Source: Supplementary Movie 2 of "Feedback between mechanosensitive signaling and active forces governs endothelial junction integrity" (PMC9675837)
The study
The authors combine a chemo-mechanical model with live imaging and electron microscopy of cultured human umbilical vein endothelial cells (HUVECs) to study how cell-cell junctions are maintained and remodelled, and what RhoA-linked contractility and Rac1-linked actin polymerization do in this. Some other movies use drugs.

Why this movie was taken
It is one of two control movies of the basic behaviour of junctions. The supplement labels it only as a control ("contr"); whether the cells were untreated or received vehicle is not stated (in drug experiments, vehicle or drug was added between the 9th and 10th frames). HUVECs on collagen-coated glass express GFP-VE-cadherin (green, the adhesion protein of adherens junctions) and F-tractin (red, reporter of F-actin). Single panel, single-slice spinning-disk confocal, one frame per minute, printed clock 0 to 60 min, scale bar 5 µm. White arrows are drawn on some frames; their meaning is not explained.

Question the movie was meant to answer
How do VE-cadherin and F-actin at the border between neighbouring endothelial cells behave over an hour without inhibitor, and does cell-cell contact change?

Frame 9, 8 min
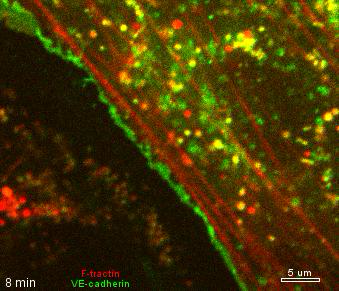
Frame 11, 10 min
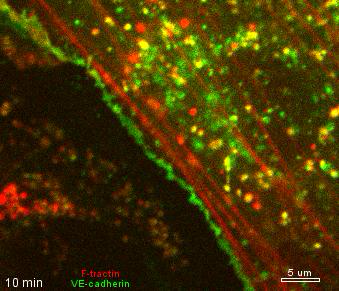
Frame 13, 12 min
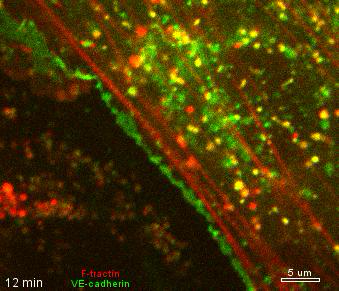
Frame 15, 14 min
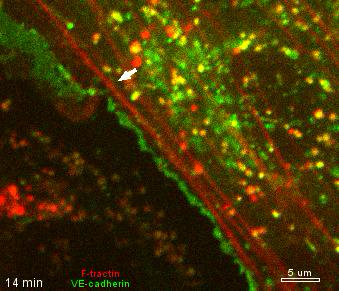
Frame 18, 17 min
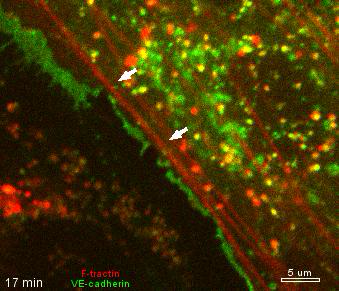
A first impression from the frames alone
F-tractin lobe and VE-cadherin sheet occupy adjoining territories and swap within about a minute. Seen: at 13 to 14 min a smooth F-tractin lobe with little VE-cadherin adjoins a VE-cadherin sheet with little F-tractin, with a rather sharp boundary. At 15 min the lobe signal is nearly gone and the VE-cadherin sheet covers its place. The signals did overlap briefly at 10 min. Known: VE-cadherin plaques are reported to form where junction-associated lamellipodia overlap a neighbour. Inference: filling several square micrometres within one frame seems too fast for new synthesis and suggests lateral flow and trapping of surface VE-cadherin as branched actin disassembles. Engaged VE-cadherin may switch actin polymerisation off locally.

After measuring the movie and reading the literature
Actin flap comes first, adhesion sheet follows
In one flap at the border of a blood-vessel cell the actin signal peaked first and the adhesion protein followed 1 to 4 minutes later, filling part of the flap rather than swapping places with it, a sequence already described for these cells.

Endothelial cells repair weak borders by pushing actin-driven flaps over their neighbours. The finding says that in one flap an F-tractin lobe and a VE-cadherin sheet hold adjoining territories and swap within a minute.

What fails first. There is no full swap: the sheet covers 28% of the newest lobe, about 4 µm2, on its inner side. The signals do not avoid each other: their correlation is weakly positive, then zero, and F-tractin is about equal inside and outside the sheet. VE-cadherin in the sheet builds up over frames 12-15 while actin is still present and changes by 1.5% across the 'swap'. A delay is not general: cross-correlation peaks at zero lag in 6 of 6 junction windows.

What holds. At frames 14-15 the newest lobe is F-tractin-rich and VE-cadherin-poor, and from frame 15 to 16 its F-tractin drops from 33 to 2 levels above background while VE-cadherin rises from 14 to 23. In the older lobe F-tractin peaks at frame 12 and VE-cadherin at frame 16. Actin therefore comes first in 2 of 2 zones of this event. Across the whole junction band, VE-cadherin is higher after than before a passing F-tractin rise in 11 of 14 events and lower in none; the cell-body control shows no such bias (36 higher, 51 lower of 152).

Repeats. Movie 1 gives only partial support. VE-cadherin is higher after the lobe in 6 of 6 hand-chosen windows, but peaks together with F-tractin in 5 of 6, and the automatic test there is negative (11 higher, 19 lower of 44, in a band containing vesicles). After CK-666, sheets give way to tethers in 2 of 2 movies by eye.

Explanation. The event fits a junction-associated intermittent lamellipodium: flap, overlap, plaque, actin loss, retraction. This order is in print for HUVECs, and a review gives the freely diffusing VE-cadherin idea. Seen here: the order and the partial cover. Untested: overlap, branched actin, and where the VE-cadherin comes from; these need z-stacks, an Arp2/3 marker and photoconversion. That engaged VE-cadherin switches actin off is not supported, since F-tractin is also lost in the 72% of the lobe without bright VE-cadherin. Tilt out of the single slice may exaggerate the speed, and the addition pause or stage shift at frames 9-11 may have triggered the flap.

Source paper. It plots protrusion area falling as cadherin returns but not this local handover; none of the figures opened shows it.

Verdict: a real but overstated single event, ordinary for this system.

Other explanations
1. Engaged VE-cadherin switches actin off locally (first reader's idea). Test possible here: F-tractin should fall more where VE-cadherin is. Result against: it falls also in the 72% of the newest lobe without bright VE-cadherin, and is about equal inside and outside the sheet. About 0.1. A low-VE-cadherin effect cannot be excluded. 2. The lobe lifts out of the single slice. For: F-tractin lost in one frame, single-slice imaging. Against: fibre and sheet stay sharp, older lobe fades over several frames. Contribution to abruptness 0.25; sole cause 0.07. 3. Retraction and compression rather than filling in place. For: front retreats after frame 16, flat total at 15-16. Against: sheet edge advances about 2 µm outward at 15 to 16 (profiles). Contribution 0.25. 4. Simple spread of cell area into a gap: any membrane raises both channels together; fits Movie 1, where peaks coincide, but not the main event, where VE-cadherin peaks later. 0.15 as the full account of Movie 1-type events. 5. Vesicle delivery: red puncta in the lobe at frames 11-13 are not VE-cadherin-rich. About 0.05. 6. Addition pause/stage shift at frames 9-11 as trigger: possible, cannot create the order. 7. Compression or channel mixing: under 0.03 for the main event; bleed-through may contribute to coincident peaks in Movie 1.

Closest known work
Nearest: PMC7815704 (passages read): JAIL overlap the neighbour, freely diffusing VE-cadherin interacts only there and forms a plaque, actin depolymerises at the front, JAIL retract, plaques cluster. Same sequence and same diffusion idea; no per-zone timing. PMC5738342 (passages read): HUVEC, plaques develop after actin/Arp2/3 protrusions; loss of Arp2/3 correlates with the end of JAIL. Same. PMC7411154 (passages read): HUVEC, Coro1B protrusion at 25 s, VE-cadherin plaque at 50 s, linear at 100 s; same order, faster, other marker. PMC6119192 (passages read): zebrafish, VE-cadherin follows the F-actin front but largely overlaps it; closer to Movie 1 than to the main event. Left as new: only numbers for one event (1 and 4 min, 28% cover).

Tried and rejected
Mutual exclusion: correlation not negative. Sudden new VE-cadherin: total +1.5% only. General lag by per-pixel peak times and cross-correlation: mixed, cross-correlation peak at 0 in 6 of 6 junction windows. Automatic event test: positive in the main movie (11 of 14), negative in Movie 1 (11 higher v 19 lower of 44); hand windows in Movie 1 positive for after-over-before in 6 of 6 but without delay in 5 of 6. Drift and brightness checked. Searches for Yamada and Nelson and for diffusion trapping gave nothing closer.

